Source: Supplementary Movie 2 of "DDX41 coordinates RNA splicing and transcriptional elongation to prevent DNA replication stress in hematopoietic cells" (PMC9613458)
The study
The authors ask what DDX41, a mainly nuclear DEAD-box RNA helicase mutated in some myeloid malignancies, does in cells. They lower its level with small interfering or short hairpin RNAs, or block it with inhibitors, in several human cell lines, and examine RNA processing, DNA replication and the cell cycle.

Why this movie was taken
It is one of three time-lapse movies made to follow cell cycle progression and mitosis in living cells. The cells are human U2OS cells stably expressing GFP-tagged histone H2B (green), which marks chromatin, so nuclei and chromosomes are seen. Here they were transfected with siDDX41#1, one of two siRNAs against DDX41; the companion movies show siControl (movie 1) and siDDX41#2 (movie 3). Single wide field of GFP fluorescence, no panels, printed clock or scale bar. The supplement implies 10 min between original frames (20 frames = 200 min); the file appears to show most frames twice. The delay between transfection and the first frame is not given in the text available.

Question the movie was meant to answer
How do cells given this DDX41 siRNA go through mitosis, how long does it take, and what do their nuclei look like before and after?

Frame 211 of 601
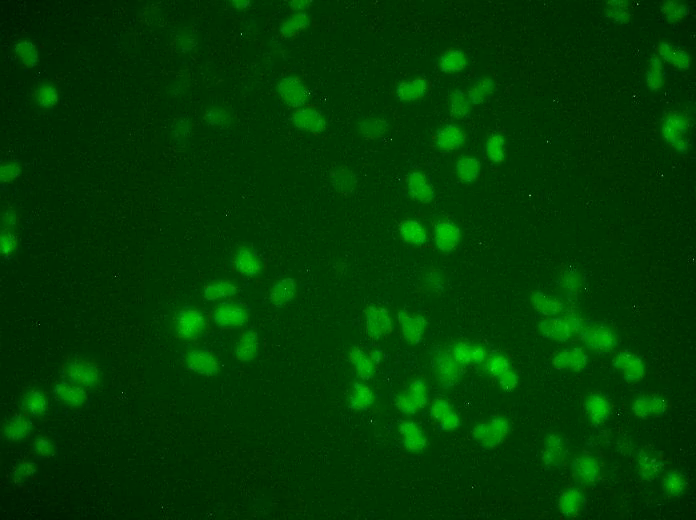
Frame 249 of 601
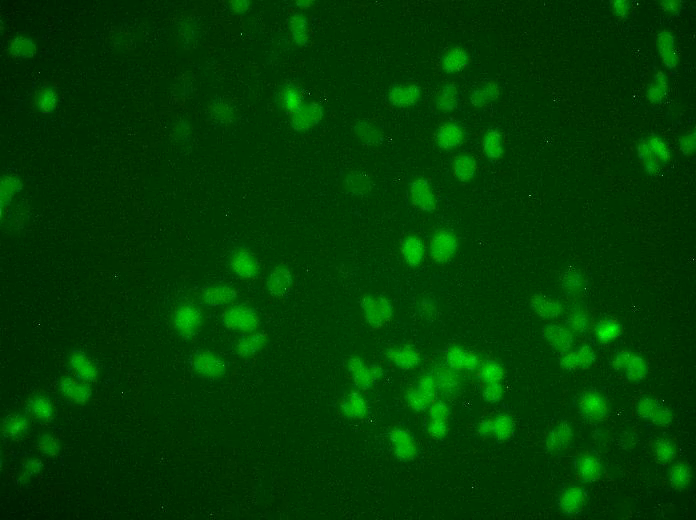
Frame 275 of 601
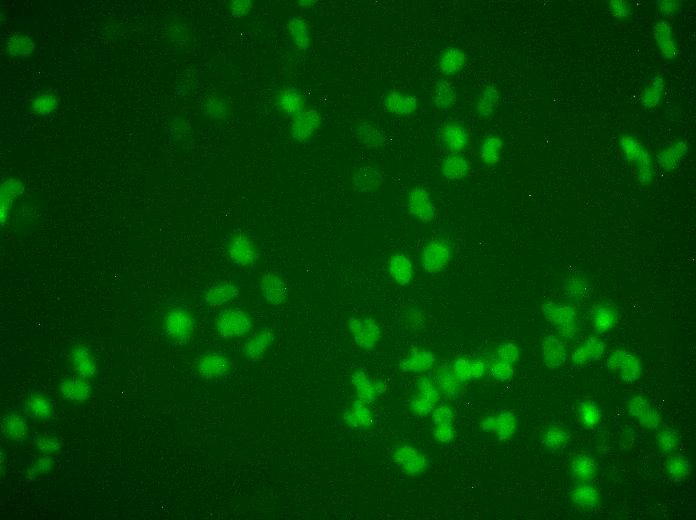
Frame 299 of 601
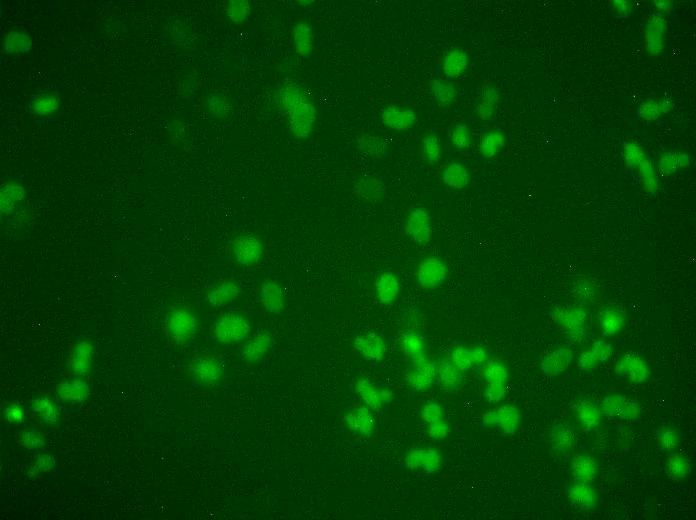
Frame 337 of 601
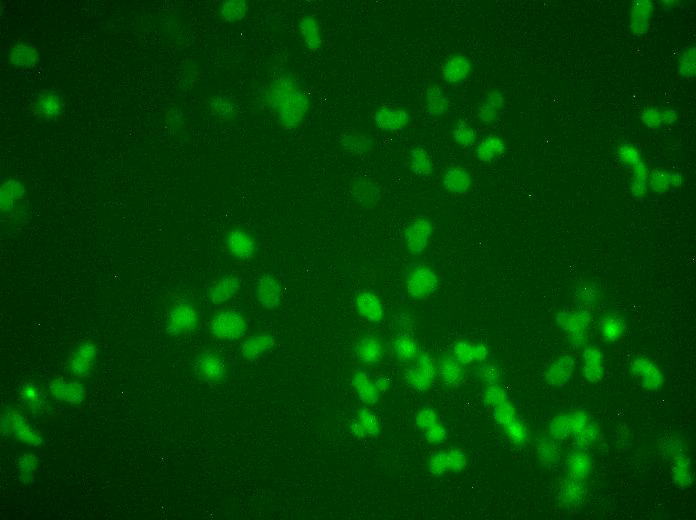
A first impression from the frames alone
A day-long rounded cell re-forms its nucleus as a ring of chromatin lobes around a pale centre. After about 21 h rounded, the chromatin does not return as one ball or as scattered micronuclei. It forms separate patches around a pale centre (473 to 549), then opens and spreads (566 to 601) without condensing again. This geometry would arise if chromosomes decondensed while held in a rosette around one pole or unseparated poles. Doughnut nuclei formed around stable pole microtubules are known from other work (PMC7072206). A monopolar or collapsed spindle after DDX41 knockdown is my inference and is not raised by the replication-stress background.

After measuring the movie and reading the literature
Rounded DDX41-depleted cell respreads with a ring-like nucleus
After about a day as a rounded blob, one DDX41-depleted cell flattened again with a lumpy, ring-shaped nucleus; two ring-like nuclei also appear with the second siRNA, one of them without a long rounded phase, and whether any came from a failed division is untested.

What cannot be tested comes first: these movies have one chromatin channel, one plane and no spindle marker, so the cause of the ring, including a monopolar spindle, is untested.

What is seen, in one cell of one followed: in the siDDX41#1 movie a two-lobed nucleus rounds near file frame 185-189 and can be followed as one object until it opens near 451-469, about 22 h at 10 min per original frame. It then forms a lumpy ring, mostly with three to five lobes. The centre falls to 0.43-0.55 of the rim between frames 497 and 553 and stays above background. The first reader described this correctly.

Whether the rounded day was mitosis is open. Peak brightness reaches 160 in only 1 of 90 frames up to 371, then repeatedly at 371-403 and 425-435, up to 200. Two movie-2 cells that divide in focus reach 197, so late condensation is plausible. Against using dimness as evidence, a third cell divides out of focus without passing 150. No plate or anaphase appears, and the brightness drops and returns. Abnormal mitotic exit is my best reading, at just under even odds; a continuous 21 h arrest is less likely.

The second siRNA repeats the shape without the sequence. In movie 3 a smooth bean-shaped nucleus becomes a patchy ring between frames 169 and 181, within about an hour, its peak going from 106 to 134 without a long rounded phase. A second movie-3 cell, boxed by the authors and captioned tripolar, is also ring-like. In control I found none; both detector tracks were gaps between nuclei. Three cells in two knockdown movies against none in one smaller control field is not a rate. Long bright cells also occur in control (cell F).

A monopolar rosette rests on geometry alone. The paper's post-knockdown spindles are bipolar or multipolar. Several poles, or a soft nucleus deformed in interphase, fit at least as well.

The paper states longer mitosis and abnormal post-mitotic nuclei in general and shows other cells in Fig S3A, without naming rings in the passages found. Doughnut nuclei around persistent microtubules are known from excess TPX2, whose authors cite earlier doughnuts linked to slippage; slippage also leaves soft, deformed nuclei. What is left as new is the occurrence after DDX41 siRNA in three cells. H2B with tubulin and centrin in three dimensions, plus rescue, would decide.

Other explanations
1. Interphase rounding or lifting out of focus, then re-spreading with a nucleus indented by perinuclear contents, about 33%. For: early blob mostly 98-157, summed light roughly kept, movie-3 bean-to-ring change (1 cell), lobed and C-shaped nuclei already at frame 1. Against: late phases at 160-200. Rounding alone concentrates light and could raise the peak, so this is not decisive.
2. Multipolar exit with joined lobes: a subtype of the best explanation, about 20 of its 48 points. For: multipolar and scattered metaphases in Figs 3D and S3B; the ring-like movie-3 boxed cell is captioned tripolar. Against: spindle not seen in this cell.
3. Monopolar or collapsed-pole rosette (first reader), about 8, also within the 48. For: geometry only. Against: spindle images shown after knockdown are bipolar or multipolar.
4. Several overlapping nuclei, about 8%. For: crowded, hazy area. Against: opens continuously from one blob and moves as one unit 465-550.
5. Degenerating or dying cell, about 11%. For: many persistent bright cells in both knockdown movies, fluctuating compaction. Against: it spreads and stays spread from about 465 to 601, about 11 h.
Caution: long bright objects are not unique to knockdown; control cell F stays at 208-214 for at least 17 original frames without dividing in that window.

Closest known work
Nearest opened: PMC7072206 (by keyword): excess TPX2 in RPE-1 gives doughnut nuclei around stable astral microtubules, often with centrosomes in the hole; most such cells had divided. It also cites earlier doughnuts after centrosome-separation defects, amplification or missegregation, some with polyploidy by slippage, so that pairing is already known. PMC13672370 (opened by keyword): slippage-derived tetraploid RPE-1 nuclei are soft and highly deformed by microtubules; different trigger, rings not named in passages read. PMC9613458 (source, opened): long mitosis and abnormal post-mitotic nuclei in general. PMC12669695 (opened, keyword passages plus abstract): loss of Aurora A activity makes segregated chromosomes bend around NuMA-rich poles. PMC4350100 (abstract only): YB-1 knockdown gives lobulated nuclei. Left as new: only that ring nuclei were seen after DDX41 siRNA, in 3 cells, one after a ~22 h rounded phase.

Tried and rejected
Identity swap with lower neighbour at 301-313: rejected. Hole detector as an automatic ring count: finds the focal ring (13 points, 513-561), but many hits are gaps between nuclei; not used for rates. Large ring in movie 3 at (345,270), frames 121-131: gap between several nuclei. Movie-3 cell at 473-505: partial overlap then shrinkage, not counted. Duration of bright objects (median 9, 4, 8 original frames in movies 2, 1, 3): mixes mitosis, death and differing brightness. Summed light as ploidy: haze shifts background. Dimness as proof of interphase: rejected, because dividing cell D stayed at or below 150. Control E's tracked values are unreliable at frame 1 (41 for a visibly bright plate), not used.

